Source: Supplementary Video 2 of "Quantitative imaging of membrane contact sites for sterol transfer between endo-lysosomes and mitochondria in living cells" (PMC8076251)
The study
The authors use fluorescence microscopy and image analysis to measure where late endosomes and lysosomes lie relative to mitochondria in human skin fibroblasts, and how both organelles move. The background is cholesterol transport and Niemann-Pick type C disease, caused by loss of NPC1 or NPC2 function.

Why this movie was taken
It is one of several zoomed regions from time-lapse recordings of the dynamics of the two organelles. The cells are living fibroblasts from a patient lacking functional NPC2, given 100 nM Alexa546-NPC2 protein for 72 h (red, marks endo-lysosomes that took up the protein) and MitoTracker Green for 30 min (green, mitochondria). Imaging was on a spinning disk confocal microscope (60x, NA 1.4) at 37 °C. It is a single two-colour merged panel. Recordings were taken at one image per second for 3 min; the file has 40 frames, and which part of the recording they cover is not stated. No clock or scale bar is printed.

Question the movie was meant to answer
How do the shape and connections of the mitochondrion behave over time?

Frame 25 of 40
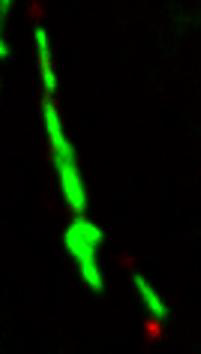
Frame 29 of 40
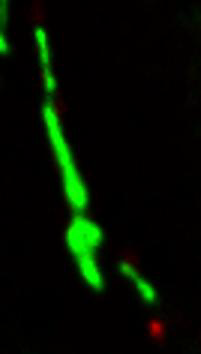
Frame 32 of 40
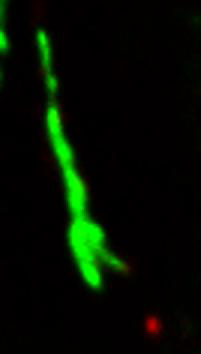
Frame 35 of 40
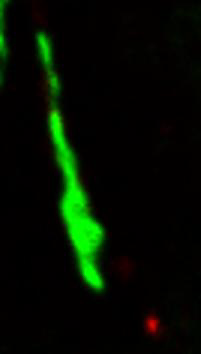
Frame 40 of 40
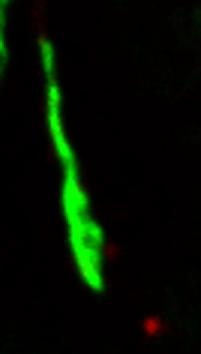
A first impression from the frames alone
Rod is reeled in: its rear accelerates just after its front joins the trunk. Seen: the rod creeps and pauses for most of the movie. Once its front signal joins the trunk (frames 31-32), its rear covers in about two frames a distance similar to the rod's own length, swings toward the trunk and is gone by frame 34. On the sheets, the rear step between frames 31 and 32 is clearly larger than the typical earlier steps. Known: mitofusins tether outer membranes and OPA1 fuses inner ones; motors can also move a whole mitochondrion. Inference: a rear that speeds up only after front contact suggests that joining changes the mechanics, for example by membrane tension pulling the rod in or by zippering along the trunk, rather than one unchanged transport run. A late motor burst that happens to coincide is the main alternative. The notes report the rear catching up but do not treat the timing as a clue to mechanism.

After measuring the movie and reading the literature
Small mitochondrion speeds up while joining a neighbour
In one event, a small rod-shaped mitochondrion made its largest jump just after its signal met that of a larger one, but it was already moving briskly before that, and a single event cannot show whether contact caused the jump or an ordinary motor-driven run happened to end there.

First, what cannot be tested: this is one joining event in one movie. None of the five other movies opened shows another, and there is no treatment that removes motors or fusion proteins. Cause is therefore untested.

What is seen. A small mitochondrial rod drifts in stops and starts toward a larger mitochondrion, enters the crotch between its side arm and trunk, and is gone as a separate object by frame 34. Its rear moves a median of 4.1 px per frame before that, and none of 17 earlier steps exceeds 14 px. From frame 31 to 32 it moves 28 px at all three thresholds. Two-frame travel of 39-40 px compares with 23 at most earlier. The field does not jump with it. The first reader saw a real burst.

Its timing is less clean. The rod is separate in frame 30 and linked by weak signal in 31. In that same interval both ends already quicken together, 13.7 and 11.4 px, with no lengthening. Jumps of that size also happened twice far from the trunk. So a run seems to have been under way, yet the exceptional step does come after first signal contact. At that step the rear moves along the rod's own axis; a turn toward the trunk is seen by frame 33.

What speaks against my own reading. A tail that follows its body fits transport, but also fits a rod pulled in by its front. I had also taken a shift of added signal up the trunk as proof that the rod ran on. A held-out control failed: ordinary trunk reshaping before contact gives equally large gains at the same places. Only the fast filling of the neck stands out, 63k in two frames against at most 19k, and it may be trunk reshaping.

What speaks for ordinary transport. With a pixel near 0.04 um (zoom inferred) the largest step is about 1.1-1.2 um, within the range of TRAK-linked motors and of contact-site velocities in the paper's Fig. 10. In Video 7 one isolated punctum makes two steps of 33 and 25 px without touching a trunk, though it is smaller and paired with an endo-lysosome.

The paper calls the event fusion and boxes it in Fig. 7 without a montage; Figs 8-10 and S8 concern contact sites. Overlay instead of fusion is not excluded, a known trap. I hold an ordinary run at about 55%, and some added pull from contact, alone or with motors, at about 30%.

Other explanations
1. Fusion or tethering pulls the rod in by its front (about 17%). For: largest step follows first bridge signal; the tail would follow the body's path here too; trunk-region signal stays higher afterwards (622k to 676k). Against: the quickening in the approach interval; no stretch at 31; one event.
2. Transport run plus extra pull after contact (about 15%). Not excluded by any measurement here.
3. Zippering along the trunk (about 6%). For: stub turns onto the side arm by 33. Against: the 31->32 step is along the rod's own axis.
4. Artefact such as dropped images in the excerpt or focus loss (about 5%). Against: the field, trunk and bright endo-lysosome show no matching jump. A net 39-63k of a 62-68k rod remains in the trunk region from frame 34, but saturation makes that rough.
5. Remaining about 2%: other. 
Separate question, undecided: fusion versus simple overlay along the optical axis. No exit from the far side by frame 40, only 6 frames later.

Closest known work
Nearest opened: PMC3486901 (passages): tip-to-side fusion as a main mitochondrial reaction, and a warning that some apparent branches are overlays of two organelles; same kind of encounter, no rear speed measured in the passages read. PMC8076251 (source; passages, figures): same event, called fusion, no kinetics. PMC8319186 (passages): TRAK2-linked motors at about 1-2 um/s, single molecules in lysate, not whole mitochondria. PMC9626967 (passages): review; mitochondrial velocity set by balance of motor forces. PMC3359327 (opened; search words met only its references, which cite Liu et al. 2009 on motility and fusion; that paper was not found in my searches). Openings only: PMC4705540, PMC12937800, PMC9817212. What is left as new: only the measured timing of one rod's largest step against first signal bridge. Six searches found no report of it, which is weak evidence of absence.

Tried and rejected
Rod signal running on up the trunk: failed its held-out control, withdrawn. Path-following of the tail as evidence against reeling in: does not discriminate, withdrawn. Mass balance: limited by saturation (14-20% of bright pixels at or above 250). Thresholds 40/60/90: step stays 28-29 px. Automatic links above 25 px in Videos 3, 8 and 9 not used (possible false links; Video 9 frames 147-148 checked, flickering segment). Front positions after frame 31 are cut off by the x=104 mask and not used.

